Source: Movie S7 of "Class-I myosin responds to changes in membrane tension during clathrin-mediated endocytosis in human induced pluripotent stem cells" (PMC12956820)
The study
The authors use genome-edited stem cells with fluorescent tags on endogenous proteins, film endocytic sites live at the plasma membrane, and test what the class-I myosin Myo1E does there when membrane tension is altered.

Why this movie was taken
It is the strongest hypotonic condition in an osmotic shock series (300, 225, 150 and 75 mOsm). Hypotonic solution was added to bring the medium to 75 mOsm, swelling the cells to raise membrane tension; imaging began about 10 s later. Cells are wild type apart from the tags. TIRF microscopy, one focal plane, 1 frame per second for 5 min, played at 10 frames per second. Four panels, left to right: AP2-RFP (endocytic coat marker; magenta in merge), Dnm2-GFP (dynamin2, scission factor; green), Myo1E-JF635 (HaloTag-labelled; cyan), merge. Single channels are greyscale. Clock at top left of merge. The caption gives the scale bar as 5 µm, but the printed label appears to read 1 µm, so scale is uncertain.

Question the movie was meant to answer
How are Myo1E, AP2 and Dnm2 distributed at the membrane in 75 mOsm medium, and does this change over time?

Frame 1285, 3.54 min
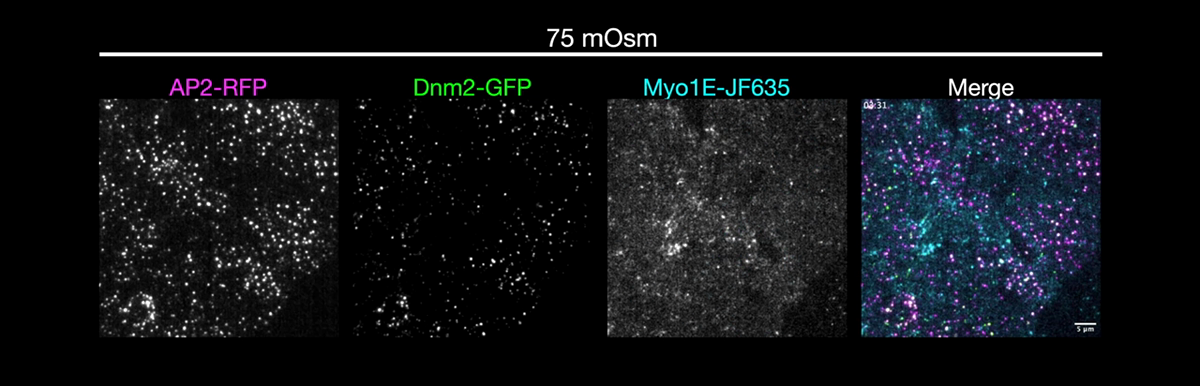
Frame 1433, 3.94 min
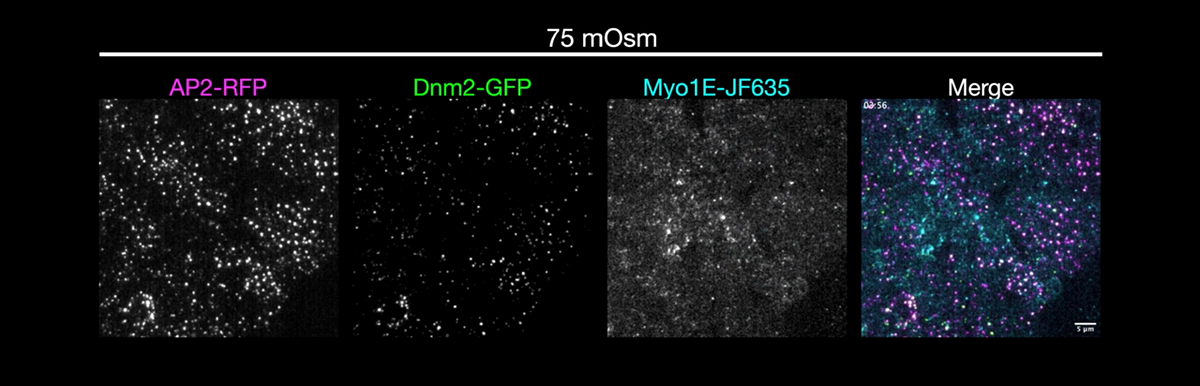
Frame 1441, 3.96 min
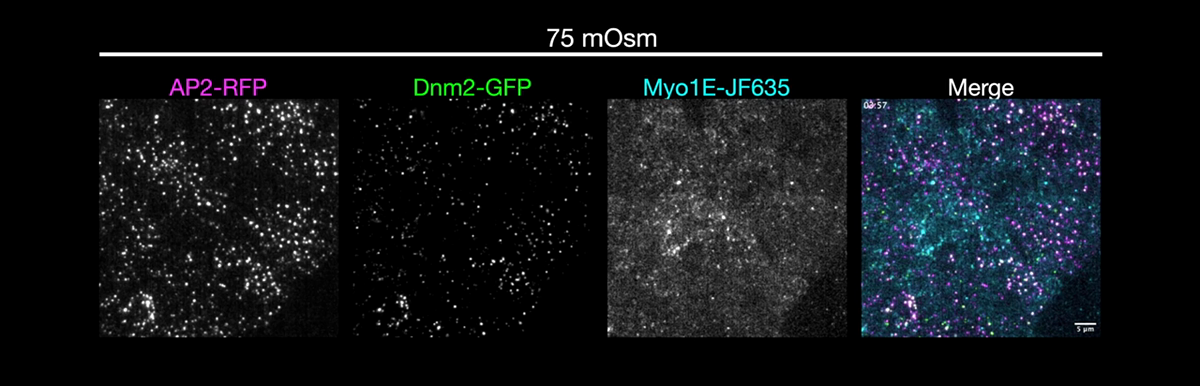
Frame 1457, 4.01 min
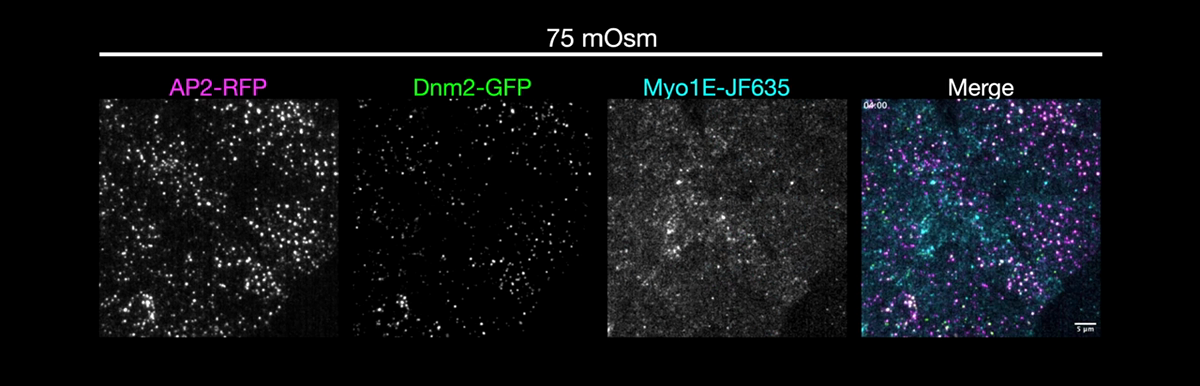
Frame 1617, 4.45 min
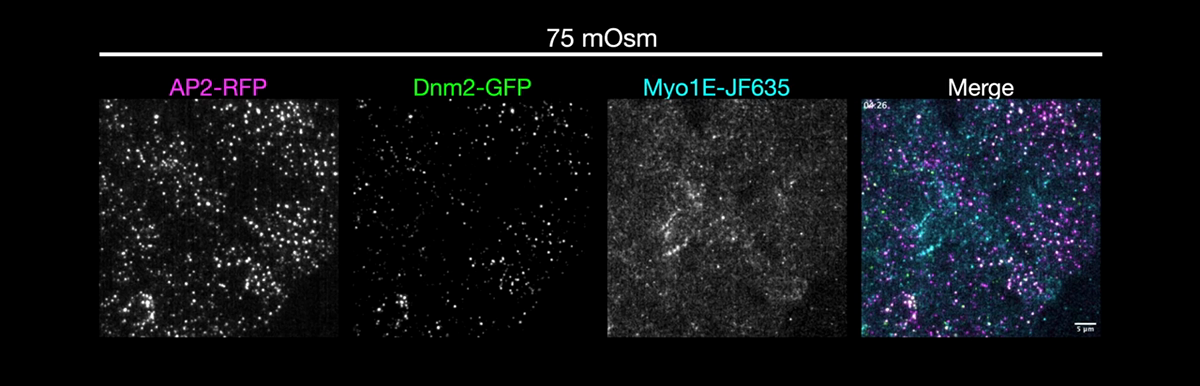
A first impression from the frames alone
Myo1E at a departing coat appears to go from cloud to compact asymmetric focus to strands. Seen: at about 3.14 min Myo1E near this coat is a small loose cloud. By 3.54–3.57 min it is a compact crescent, at 3.94 min a small chevron, and at 4.00–4.01 min a bright elongated focus. By 4.14 min the focus has broken up, and granular or short strand-like signal occupies the membrane just beside and below it by 4.28–4.43 min. The notes recorded the loss of AP2 and Dnm2 but not this shape sequence. Established: branched actin at mammalian pits can be asymmetric, and Myo1E arrives late. Inference: the off-round focus could be a one-sided actin–Myo1E cap that pushes a stalled pit and then disperses into the cortex. The shapes are close to the resolution limit, so noise could produce some of them.

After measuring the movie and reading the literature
Motor burst beside a departing endocytic coat
At one endocytic site the motor protein Myo1E brightens for about 40 seconds as the coat disappears, partly merging with a separate Myo1E spot that was there before and after, and the described sequence of shapes was not found in full at any of 12 other sites viewed.

What cannot be tested comes first. The proposed one-sided actin-Myo1E cap needs an actin channel, bead registration and raw pixels; this movie has none. Force and dispersal as a mechanism are therefore untested.

What is seen is one site. A coat grew for two minutes, gained Dnm2 from about 100 s, and lost most AP2 between 210 and 250 s. Myo1E at the coat rose sharply from about 205 s, peaked at 235-240 s and was largely gone by 260 s. It is the brightest of 21 AP2 losses in the movie, and drift or saturation does not explain it.

The shape sequence is less secure. A Myo1E spot about 0.45 µm to the south-west was fitted throughout 100-300 s, before and after the coat was lost. Three fixed round spots fit better than one fixed round spot, with the coat spot alone rising from zero to 236 and back. That explains much of the elongation, but not all: the simulation covers 3 of 6 cited frames, the other three being rounder; the south-west spot itself varies 1.6-fold; and a difference image remains elongated. I did not compare an object changing shape frame by frame, or measure curvature, so 'crescent' and 'chevron' are neither confirmed nor refuted.

The strands belong largely to a cortical patch 3-4 µm to the lower right, present in the first 75 s and back from about 230 s while the focus was still bright. A dark gap separated them until 254 s; afterwards it partly filled and a spot just north-east brightened, so minor local spread is not excluded.

The transient lies about 1 px (0.23 µm) from AP2, pointing up and not toward the strands. Registration is uncertain by several tenths of a pixel. The value is within the upper range of the paper's STORM distances, 129±59 nm.

The full sequence appeared in 0 of 12 other events viewed in S7 and S6; one S6 event at 300 mOsm partly resembles it. Myo1E above control near AP2 loss was found at 5 of 21 (S7), 11 of 59 (S6) and 13 of 94 (S1). Myo1E followed Dnm2 in 2 of 5 S7 events, and here a second Dnm2 maximum coincides with the Myo1E peak.

The source paper already reports late, one-sided Myo1E at slow sites, more often at 75 mOsm, and PMC9217951 reports live off-centre Arp2/3 at stalled sites. What is left as new is one site's time course: ordinary biology with an over-read shape.

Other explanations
1) One changing, one-sided Myo1E structure at the coat. FOR: transient about 1 px off AP2, extra elongation after subtraction, fixed-spot misfits. AGAINST: the SW spot predates and outlives the coat; offset falls to about 0.8 px if the poorly known registration shift is applied. About 25%. Force from an actin cap: untested.
2) Focus disperses into the cortex. FOR: gap fills and NE spot rises after 255 s. AGAINST: patch present earlier and back by about 230 s, dark gap to 254 s. About 12%.
3) Cortical Myo1E flow reaches the site by chance. FOR: moving Myo1E territories in this cell. AGAINST: confined, at the coat, timed to AP2 loss. About 10%.
4) Noise, drift, saturation. AGAINST: signal far above controls, drift about 0.3-0.5 px, few saturated pixels. About 2% for the rise; likely for single-frame shape names.
5) AP2 loss is disassembly or leaving the TIRF field without scission (independent of 1-4). FOR: Dnm2 signal stays. Not excluded.

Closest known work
Nearest: PMC12956820 (source, opened): same protein, cells and shock; late, one-sided Myo1E at slow sites, asymmetry from fixed STORM. PMC9217951 (opened, passages): live ARPC3 about 150 nm off-centre from AP2 and Dnm2 at scission in hiPSCs, actin at stalled sites; differs in protein and no shock. PMC9576739 and PMC10393992: abstracts in search results only: edge actin at flat lattices; CIP4 asymmetric closing. PMC13099599 (commentary): not in the open collection. Left as new: only the time course of one site.

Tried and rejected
Not run or not possible: raw-pixel PSF and bead registration (only downsampled, compressed movies); simultaneous ArpC3 (not imaged); one frame-by-frame elliptical object against several spots; curvature against noise. Tried: one fixed round spot (worse than three); strands as outflow (patch precedes; gap fills later); two next-strongest S7 losses (no sequence); ten transient events viewed (no full repeat, one partial in S6); Dnm2 lag (inconsistent in S7; 5 of 7 positive in S6, 6 of 7 for ArpC3 in S8). S10 gave 0 qualifying transients among 25 peaks: uninformative, since its genotype is wrong for the test and no visible case was found by the same detector there. Difference image: still elongated.

